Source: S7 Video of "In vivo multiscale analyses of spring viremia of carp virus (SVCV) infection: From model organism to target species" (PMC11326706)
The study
The authors engineer traceable recombinant SVCV, a fish rhabdovirus, and use live imaging in carp and zebrafish larvae to follow infection and the host's innate immune response.

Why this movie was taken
It belongs to a laser-injury test. A crescent-shaped wound was made by two-photon photoablation in the trunk epidermis, just above the urogenital aperture, of an anaesthetised 3-day-old Tg(mpx:GFP)i114 larva. The larva was then bathed for 1 h in rSVCV-mCherry and rinsed. Green: neutrophils (mpx:GFP). Red: mCherry, made by virus-infected cells. Single panel, live confocal view of the wound site; the wound is not outlined. S6 is another infected larva; S4 and S5 are mock-infected controls. Stacks were taken every 2 min for 18 h, stated as 4 to 22 h after wounding (2 to 20 h after infection). The printed clock runs 0.000 to 19.008 without a unit, apparently hours from the start of filming. No scale bar.

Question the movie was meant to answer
How do neutrophils behave at a wound over time in a virus-exposed larva, and where is viral signal seen?

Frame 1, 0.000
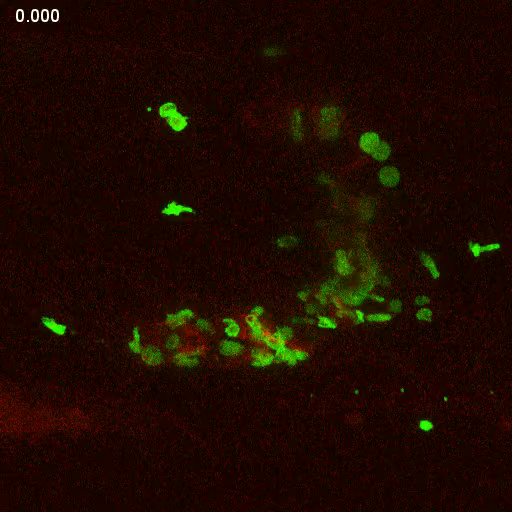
In a 3-day zebrafish larva, a thin epidermis seals the trunk, and neutrophils patrol the tissue beneath or wait in reserve, largely in the caudal haematopoietic tissue near this site. From other work, damaged epithelium releases hydrogen peroxide, nucleotides and chemokines such as Cxcl8, which draw neutrophils in to clear debris and microbes before they disperse or die. Here SVCV adds a second challenge: the breach may give it access to cells, and any cell that transcribes the recombinant genome should make mCherry.

Recruitment is already well under way about 4 h after wounding. Mpx:GFP cells crowd along an arc that probably follows the crescent wound, while a few bright cells lie apart from it. Elongated, branched outlines suggest that some neutrophils are crawling, though one frame cannot show movement. Others are rounded, and the dimmer, larger round cells could be stressed neutrophils or another cell type with weak GFP.

Faint red signal lies among the clustered cells. Only about 2 h after infection began, this is early for viral mCherry, so autofluorescence from burned tissue is more likely; the diffuse ventral patch is probably yolk or gut. Infection is therefore not yet established by this frame. The movie will test whether neutrophils stay, leave or die, and whether new mCherry-positive cells appear.

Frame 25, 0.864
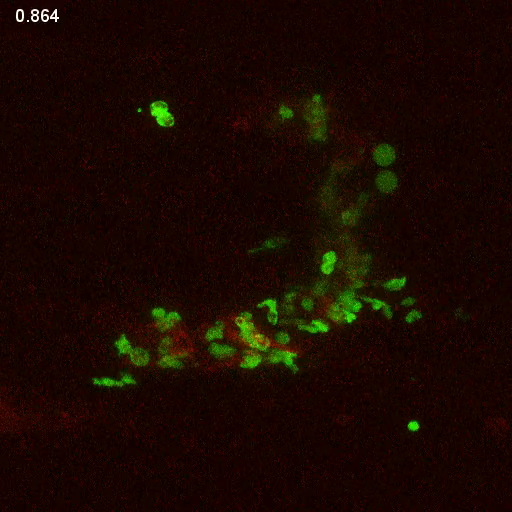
Two behaviours separate over these roughly 50 minutes: neutrophils in the surrounding trunk keep patrolling, while most at the wound stay put. Bright, ragged mpx:GFP cells cross the tissue outside the arc, constantly remaking their protrusions, and several enter or leave view. One reaches the edge of the cluster, but others pass elsewhere, so this is not simple one-way homing. Within the arc, cells shuffle and change shape without clearly dispersing, probably held by local chemoattractants, adhesion and debris, though some may be too damaged to crawl.

One of the three large, smooth, dim spheres vanishes late in the interval, after remaining nearly immobile. Swelling would dilute cytosolic GFP, so I suspect these are dying neutrophils and that this one ruptured; detachment from the wound is also possible. The bright rounded pair outside the arc persists.

Red signal remains faint among the clustered cells, with no distinct new mCherry-positive cell, so productive infection is still unproven here.

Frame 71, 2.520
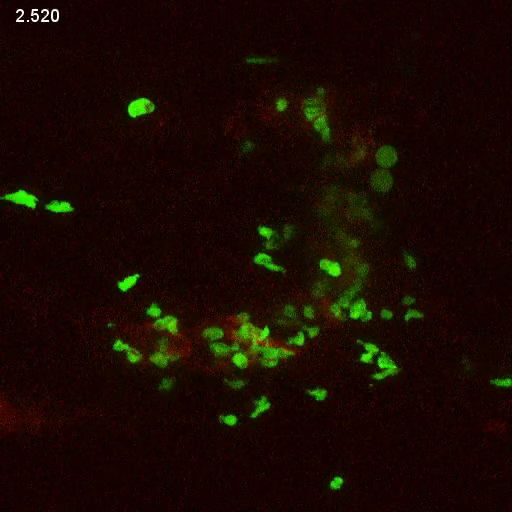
Neutrophil traffic around the wound increases over these 1.7 hours while the core cluster holds. More bright, ragged mpx:GFP cells now occupy the tissue ventral to the arc and within its concavity, reshaping as they crawl. Some lie against the cluster and others well away, so arrivals and departures probably overlap; the sampled positions cannot assign each cell a direction. Continuing wound signals, possibly relayed by neutrophils themselves, could sustain this traffic, though viral sensing could contribute.

Several clustered cells show dark, vacuole-like spaces, consistent with debris uptake or stress. Outside the arc, the rounded pair compacts into one oval body and briefly extends a protrusion, so at least one cell was alive; close apposition or engulfment of its partner could explain this.

The two remaining dim spheres stay intact, weakening my suggestion that such cells are swelling toward rupture. Red signal keeps its place among the clustered cells without clear spread, again favouring damaged-tissue autofluorescence over new infection.

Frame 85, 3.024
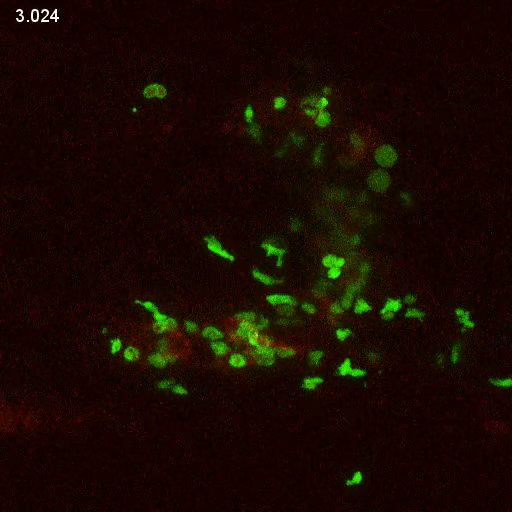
Recruitment and local turnover run side by side in this half hour. Two crawling neutrophils enter the concavity within minutes and probably join others milling there. More mpx:GFP cells then lie inside the arc and near its dorsal end, while the tissue on the opposite side also gains scattered cells, so the wound attracts traffic without simply accumulating it. The core cluster holds its place, and several of its cells remain rounded with clear, vacuole-like centres, consistent with ingested debris or failing health.

The isolated oval body outside the arc dims sharply by mid-interval, hollows into two compartments and leaves a small GFP-positive fragment nearby. Its outline stays crisp, so leaving focus alone is unlikely; I suspect a dying neutrophil, or one digesting its partner. The reddish interior may be unmasked autofluorescence, and infection cannot be inferred from it.

Both dim spheres persist, and red signal elsewhere does not spread.

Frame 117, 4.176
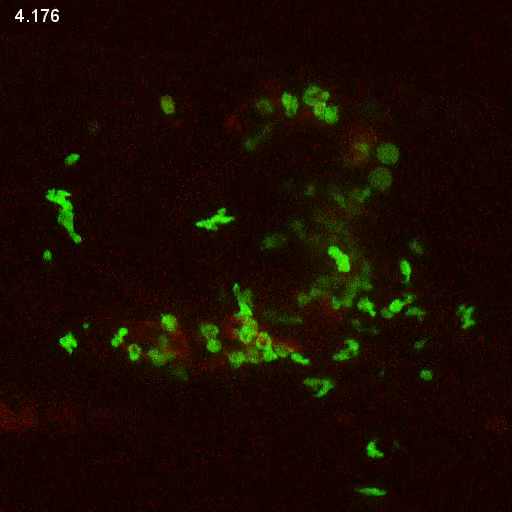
Neutrophil traffic now extends toward the open side of the crescent while the core cluster stays occupied. Within the concavity, motile mpx:GFP cells keep rebuilding their protrusions but become fewer, and others appear beyond its opening, where several lie close together by the end. Some may be reverse-migrating, but cells also enter from outside, and one branched cell now contacts the core, so this is continued exchange, not clear resolution.

On the arc, a bright group of rounded cells draws into one compact, elongated body; tight adhesion or one cell engulfing another could explain this. In the core, a ring-like neutrophil surrounds a reddish centre, probably autofluorescent debris it has ingested, although uptake of infected material remains possible.

The isolated oval body outlasts its hollowing and compacts into a single lobe with mixed signal, so if it is dying, it is not promptly rupturing. The dim spheres persist, and roughly 6 h after infection began no expanding mCherry focus is evident.

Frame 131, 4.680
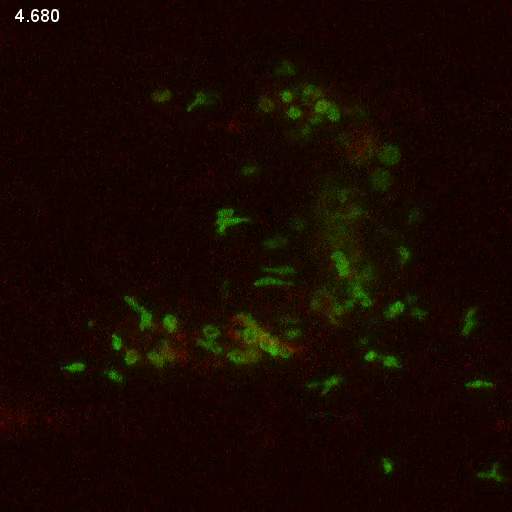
Neutrophils are still being drawn to the wound about 8.7 h after injury. The elongated mpx:GFP mass beyond the crescent's open side stretches, then resolves into two crawling cells that probably had only brushed past each other. Over the next quarter hour they diverge: one heads toward the dorsal end, stopping near the isolated oval body, and the other crosses to the ventral arm and settles against its cells. I suggested that some neutrophils on this side were reverse-migrating, but these two move toward the wound, perhaps each following the nearer source of attractant.

The branched neutrophil in the concavity barely travels while remaking its protrusions, so it may be probing or handling something. Most rounded, vacuolated cells on the arc hold position, probably retained or feeding. GFP dims and recovers across the whole field, so the final dimness is not neutrophil death.

The dim spheres and oval body persist. About 6.7 h after infection began, red signal has still not spread from the injured tissue.

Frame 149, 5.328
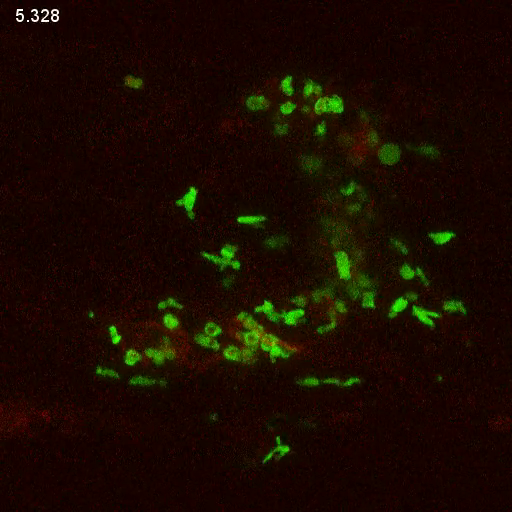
The wound keeps its neutrophil core while mobile cells circulate past it, now about 9.3 h after injury. Rounded, vacuolated mpx:GFP cells on the ventral arm barely move, some still ringing reddish centres, as expected of retained or feeding cells. Crawling neutrophils collect in the gap between this arm and the bend of the arc, probably drawn by local signals. The branched cell in the concavity, which I thought was handling something, stretches and apparently moves off toward the open side, so its pause was probably temporary.

The lower dim sphere disappears within the last six or seven minutes without visible shrinkage, while its neighbour stays intact. This second abrupt loss revives my suspicion of lysis, though detachment remains possible. The isolated oval body moves gradually away from the wound, fastest at first, against stationary neighbours; it may be crawling, or be cargo inside an unlabelled macrophage.

Red signal still forms no expanding focus, about 7.3 h after infection began.

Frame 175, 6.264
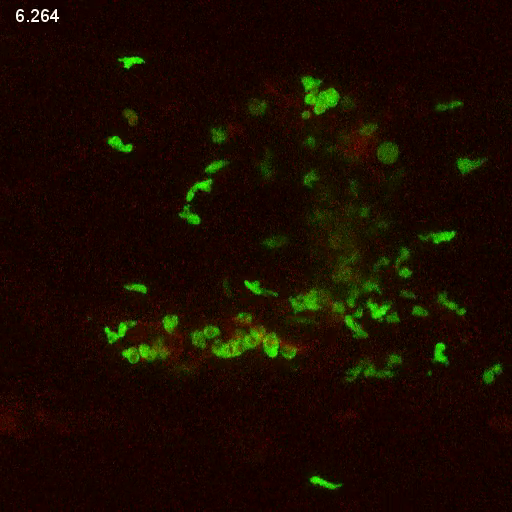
The wound now reorganises its neutrophils: resident cells pack more tightly while crawling cells spread more widely, about 10.3 h after injury. At the dorsal end, loosely spaced mpx:GFP cells have drawn into a compact clump by mid-interval and stay together, while cells flanking them fade or disappear. Local swarming, which in other zebrafish wounds is driven by leukotriene B4 from clustered neutrophils (PMC7372224), is one explanation; shared adhesion to debris is another. Rounded cells on the ventral arm also press together in a near-continuous row.

In the concavity, a straight, rod-like neutrophil barely moves for over half an hour, then is gone, so it was probably lodged in a narrow tissue space rather than dead. Bright cells later line up toward the open side as others appear farther out around the wound, consistent with some dispersal.

The oval body reverses its drift and moves ventrally in an uneven burst while the last large dim sphere stays fixed; crawling or carriage by an unlabelled macrophage still fits. Red signal in the wound does not spread about 8.3 h after infection began. A barely detectable red patch in the ventral tissue below the row, near the end of the gut, is still too weak to interpret.

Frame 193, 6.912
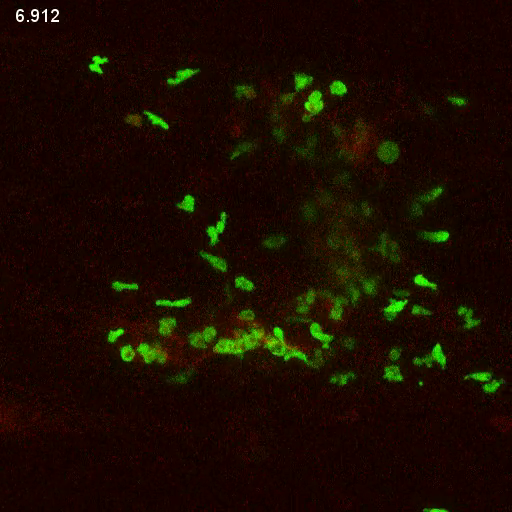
The wound's neutrophil aggregates prove dynamic about 10.9 h after injury. The dorsal clump loosens: one rounded mpx:GFP cell separates within about 20 minutes, leaving a smaller knot between neighbours by the end. I explained its packing by swarming or shared adhesion; the hold on these cells was evidently temporary, perhaps because local signals faded. The bright group at the bend also breaks up as crawling cells pass through, whereas the rounded, vacuolated row on the ventral arm stays put.

Traffic runs both ways. Several neutrophils move deeper into the concavity, while what is probably one cell climbs from ventral tissue toward the arc, turns short of it and crawls out of view. Such a loop suggests patrolling, or a gradient too weak to capture every cell.

The oval body turns but hardly travels, even as neutrophils pass close by; they do not visibly engulf it. The last dim sphere persists. About 8.9 h after infection began, red signal in the wound does not spread, and the very faint patch in the ventral tissue persists without clear growth.

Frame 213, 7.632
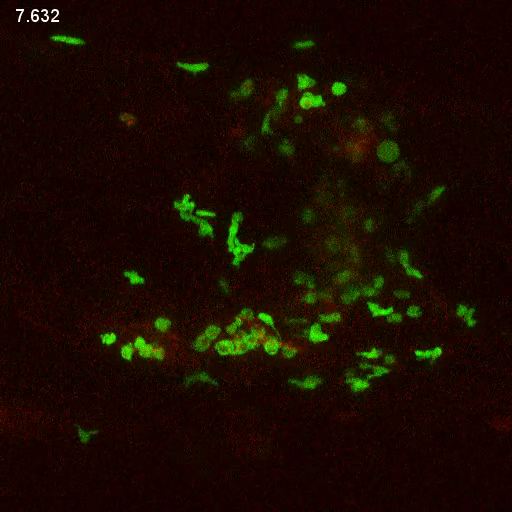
Neutrophils now exchange along shared routes and by contact with one another, about 11.6 h after injury. Ventral to the bend, crawling mpx:GFP cells stretch out and line up almost end to end for roughly 20 minutes, then break into a looser group. A narrow tissue plane or vessel edge could channel them, though following signals from neighbours is possible. In the concavity, separate cells draw into two touching groups, probably brief contacts like those seen earlier.

The rounded, vacuolated row still holds. Above it, an elongated neutrophil draws out a thin tail reaching one rounded cell, then shortens while the thread remains. Its rear may still be attached as it tries to move, or it may be probing its neighbour.

A branched neutrophil touches the isolated oval body, stays roughly ten minutes and crawls off dorsally without taking it up, so contact alone does not trigger clearance here. The last dim sphere persists. About 9.6 h after infection began, red signal in the wound does not spread, but the faint patch in the ventral tissue is slightly larger and brighter. It carries no GFP, so it is not a group of neutrophils; early infection, gut contents or pigment cells could all explain it.

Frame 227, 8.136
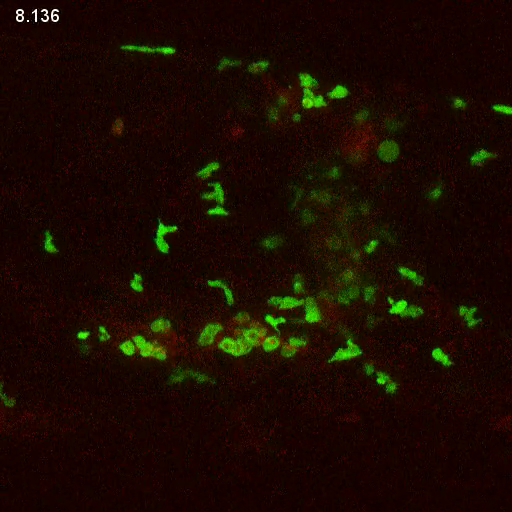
Neutrophil attachment at the wound proves durable, while crawling contacts stay brief, about 12.1 h after injury. The neutrophil with the thin tail swings, rounds and branches for half an hour without losing its link to the same rounded cell. That outlasts simple probing and favours an anchored rear, although it may be gripping or pulling at this cell. The vacuolated row around it holds.

By contrast, the ventral file of mpx:GFP cells largely clears within 15 minutes, and the concavity's groups separate, with another forming briefly, so neither is a lasting swarm.

Rounding is not always terminal: the smooth cell by the dorsal clump becomes irregular and pointed at the end. At the outer tip of the ventral arm, another rounded cell elongates and within about 10 minutes splits into two bodies; a third, dimmer one lies beside them soon after. The cell has probably fragmented, though the third body could have come from elsewhere.

The oval body and dim sphere persist. A compact red spot near the dorsal end was already faintly present, and the faint patch in the ventral tissue hardly changes, so new infection remains unproven at 10.1 h.

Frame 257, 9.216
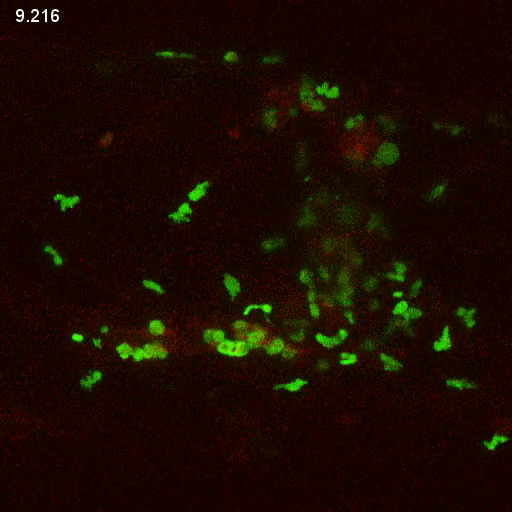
The link between one neutrophil and the ventral row now outlasts an hour, about 13.2 h after injury. The mpx:GFP cell rounds, hooks over and finally stretches sideways, yet its thin tail keeps pointing to the same rounded neighbour. It can remodel its front but not leave, which strengthens my case for a rear that fails to detach; gripping its neighbour remains possible. In the row, two vacuolated cells become one compact, elongated profile around reddish centres, probably through close adhesion or shared debris, since fusion cannot be resolved.

Crawling cells keep exchanging. In the concavity, two neutrophils meet end to end and stay paired for about 20 minutes while turning, and more gather near the bend after mid-interval.

At the ventral arm's outer tip, the three small bodies keep their places even as a crawling neutrophil presses against them and moves on, as expected of fragments rather than living cells. The oval body drifts away from the wound, then stalls; the dim sphere persists. Red signal in the wound does not spread about 11.2 h after infection began, while the faint ventral patch grows a little further.

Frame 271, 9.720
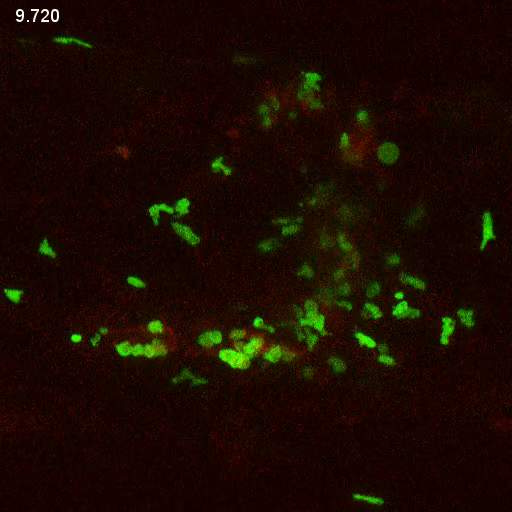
The tethered neutrophil reaches the limit of its reach and recoils, about 13.7 h after injury. Its mpx:GFP body pulls away from the ventral row for roughly 15 minutes, drawing out a long thin tail, then snaps back within minutes into a small rounded cell beside its attachment. The tail's end stays at one spot just above the row, so I would revise my view that it holds a particular neighbour: matrix or debris could anchor it equally well. A rear that fails to release still fits.

Crawling cells continue to make short-lived contacts. The concavity pair parts, and other neutrophils later join them in a loose group. At the bend, several cells suddenly pack together in the last few minutes, possibly a small swarm; its persistence will tell.

The oval body stalls, then moves back toward the wound, so its outward drift was not a steady departure. The dim sphere and the arm-tip fragments persist. About 11.7 h after infection began, the wound's red signal moves slightly ventrally with the row's inner cells rather than spreading, and the faint patch in the ventral tissue continues to grow slowly.

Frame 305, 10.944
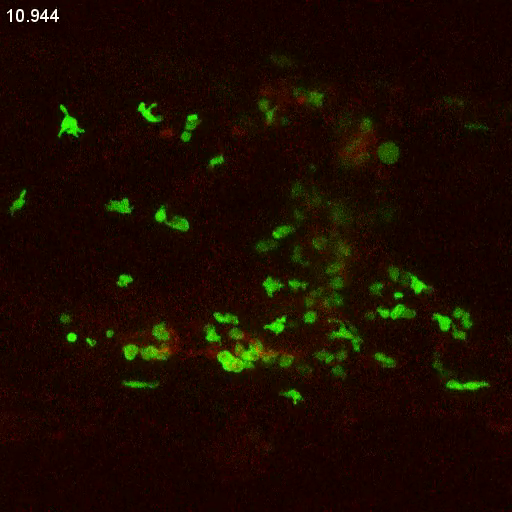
Traffic shifts to the dorsal side of the crescent's opening about 14.9 h after injury, while the vacuolated cells of the ventral row stay. Crawling mpx:GFP cells enter there in the second half of the interval, and by the end several branched or rounded ones surround the isolated oval body. One touches it minutes earlier, yet the body remains visible afterward, so contact again fails to clear it. It creeps at first, then moves faster toward the dorsal arm of the wound and has lost most of its GFP, which fits digestion or decay inside an unlabelled macrophage.

The tethered neutrophil stretches once more, then moves down onto its anchor and joins the row within about 15 minutes; its rear was evidently held firmly enough for the front to give way. The packing at the bend loosens, so it was not a lasting swarm. One lone neutrophil in the concavity reshapes for over an hour while hardly travelling, suggesting local retention without a crowd.

The dim sphere and arm-tip fragments persist. Within the ventral row, red signal draws into a thin strand linking its cell groups, probably as the wound margin or its debris is pulled together. The patch in the ventral tissue nearly doubles in brightness, so possible infection there needs a marker at 12.9 h.

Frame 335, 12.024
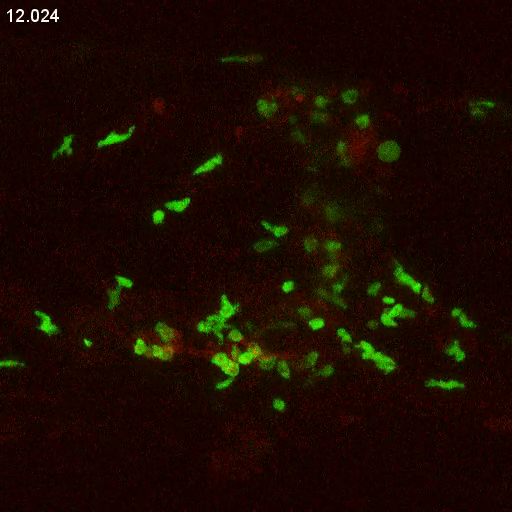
Crawling neutrophils briefly fill the concavity and some feed back into the wound, about 16 h after injury. Extra mpx:GFP cells appear there within 20 minutes, then an elongated one approaches the ventral row and packs against its cells in the last 10 to 20 minutes, a sign that the row still attracts or traps newcomers; earlier packings here dissolved, so this one may too.

One neutrophil in the concavity loses its teardrop shape, rounds up and stays fixed for the hour. Passing cells touch it and leave without removing it; it may be resting or unhealthy, but death is not shown.

At least one neutrophil lingers at the oval body, which remains intact, now with red signal alone. The body holds still for about 40 minutes, then sets off dorsally in the last 20, leaving its visitor behind. Only one of the three arm-tip fragments remains in view; crawling cells passed nearby, so uptake is possible, as is loss from focus.

The dim sphere persists. The row's outer cells and their red signal shift inward by about half a cell width, as closing tissue might pull them. The GFP-free patch in the ventral tissue keeps brightening about 14 h after infection began; infection or autofluorescence could explain it.

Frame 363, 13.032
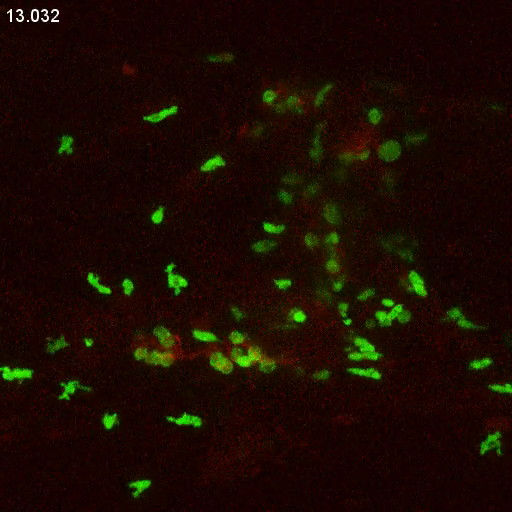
Release from the wound becomes clearer about 17 h after injury, while the vacuolated ventral row stays. An elongated mpx:GFP cell pressed beneath the row peels off within about 10 minutes, then, apparently the same cell, crawls steadily ventrally for the rest of the hour. Others appear in that previously sparse tissue. This supports some neutrophils migrating away, perhaps because attractant has weakened or their receptors have desensitised. Retention is selective, though: as the branched group above the row splits, one cell moves into the concavity while another stays beside the row. At the bend, several neutrophils finish stretched side by side, perhaps confined by tissue planes, and a few small GFP-positive beads appear beside them, probably shed cytoplasm or an early sign of breakup.

The fixed rounded cell in the concavity becomes pointed, suggesting it is alive and resting.

The oval body moves dorsally away from the wound throughout, without a visible neutrophil escort; carriage by an unlabelled macrophage remains plausible. The dim sphere and the red patch beside it stay put. The separate patch in the ventral tissue brightens a little more but gains little area about 15 h after infection began.

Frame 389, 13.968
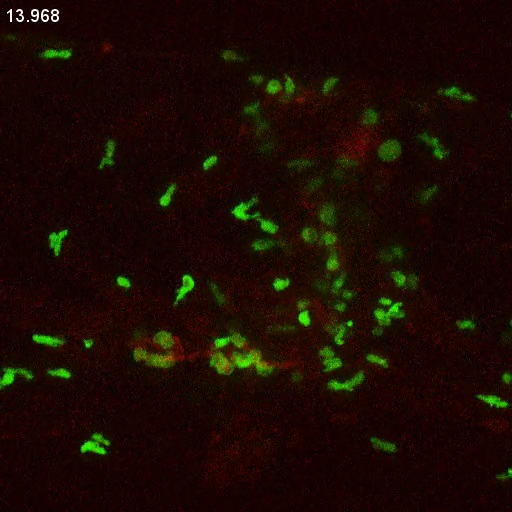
Retention at the wound is reversible for some neutrophils about 18 h after injury. The rounded mpx:GFP cell in the concavity, fixed for about three hours, puts out and withdraws a ventral protrusion, then elongates and crawls dorsally in the last 15 minutes or so, confirming that it was alive and pausing. The cell beside the vacuolated row instead creeps in, rounds and packs against it, so the row still holds newcomers even as other neutrophils roam.

Nearby, a branched neutrophil becomes a hollow, rounded body with a mobile extension and hardly travels for the rest of the hour. A large phagosome would explain this, as would a crawling cell clinging to a vacuolated neighbour. Ventrally, two neutrophils join in a stretched profile, then part within about ten minutes. GFP-positive beads near the bend persist.

Crawling cells pass the remaining arm-tip fragment without removing it. The oval body drifts farther from the wound, still consistent with macrophage carriage. The dim sphere persists. Red signal stays along injured tissue, and the patch in the ventral tissue changes little about 16 h after infection began, so whatever produces it is no longer spreading quickly.

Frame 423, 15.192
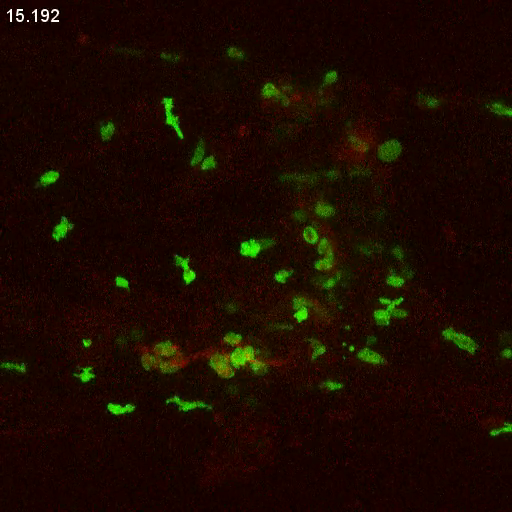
About 19 h after injury, the wound still holds its vacuolated neutrophils and attracts new visitors, although many mpx:GFP cells roam free. One enters the red patch beside the dim sphere and a neutrophil is seen there for most of the hour, perhaps inspecting damaged tissue. The ventral row's outer group shifts ventrally and slightly toward its inner neighbours while the sphere stays put, possibly as healing tissue contracts.

The hollow neutrophil in the concavity keeps its place but changes from tailed to triangular to two-lobed. Such reshaping around a reddish centre favours one living cell carrying a phagosome, though a clinging partner is not excluded. Near the bend, small GFP-positive dots persist, consistent with neutrophil breakup or shed cytoplasm. Rod-like cells repeatedly occupy the same line in the concavity, supporting a confining tissue plane.

The oval body moves farther away, faster late on. About 17 h after infection began, red signal in the row is confined to a smaller area without increasing in total, and the patch in the ventral tissue is stable.

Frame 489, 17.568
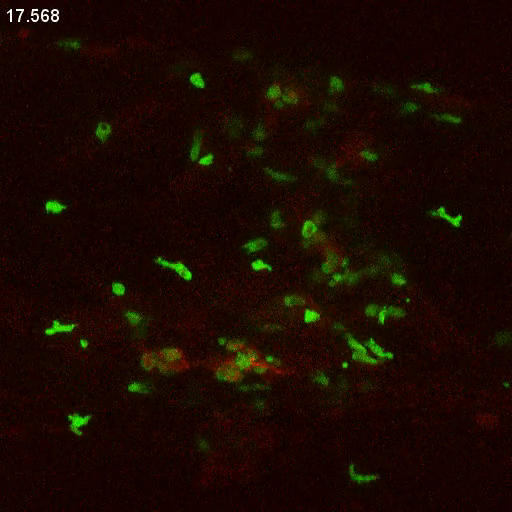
Neutrophil loss and retention continue side by side about 21.5 h after injury. Near the bend, small GFP-positive dots multiply within 25 minutes, then dwindle to one or two over the next 90. This strengthens the case for neutrophil breakup or shed cytoplasm, followed by probable clearance, although the engulfing cell is not seen.

The last large dim sphere, already slightly oval, shrinks and fades over about 45 minutes, leaving the red patch in place. The two earlier spheres each vanished between neighbouring frames, so this is a different kind of loss: slow collapse, gradual uptake or sinking out of the imaged depth would fit better than rupture. The vacuolated ventral row holds, but its GFP weakens against the red signal around it, suggesting ageing or digested cells more than new infection.

In the concavity, a neutrophil reshapes in place for the whole interval, repeatedly shows a dark vacuole, then stretches, so it is alive but retained. The arm-tip fragment reappears after crawling cells covered it, so contact did not clear it. The oval body drifts farther away. The patch in the ventral tissue gains little about 19.5 h after infection began, and red signal in the row does not increase in total.

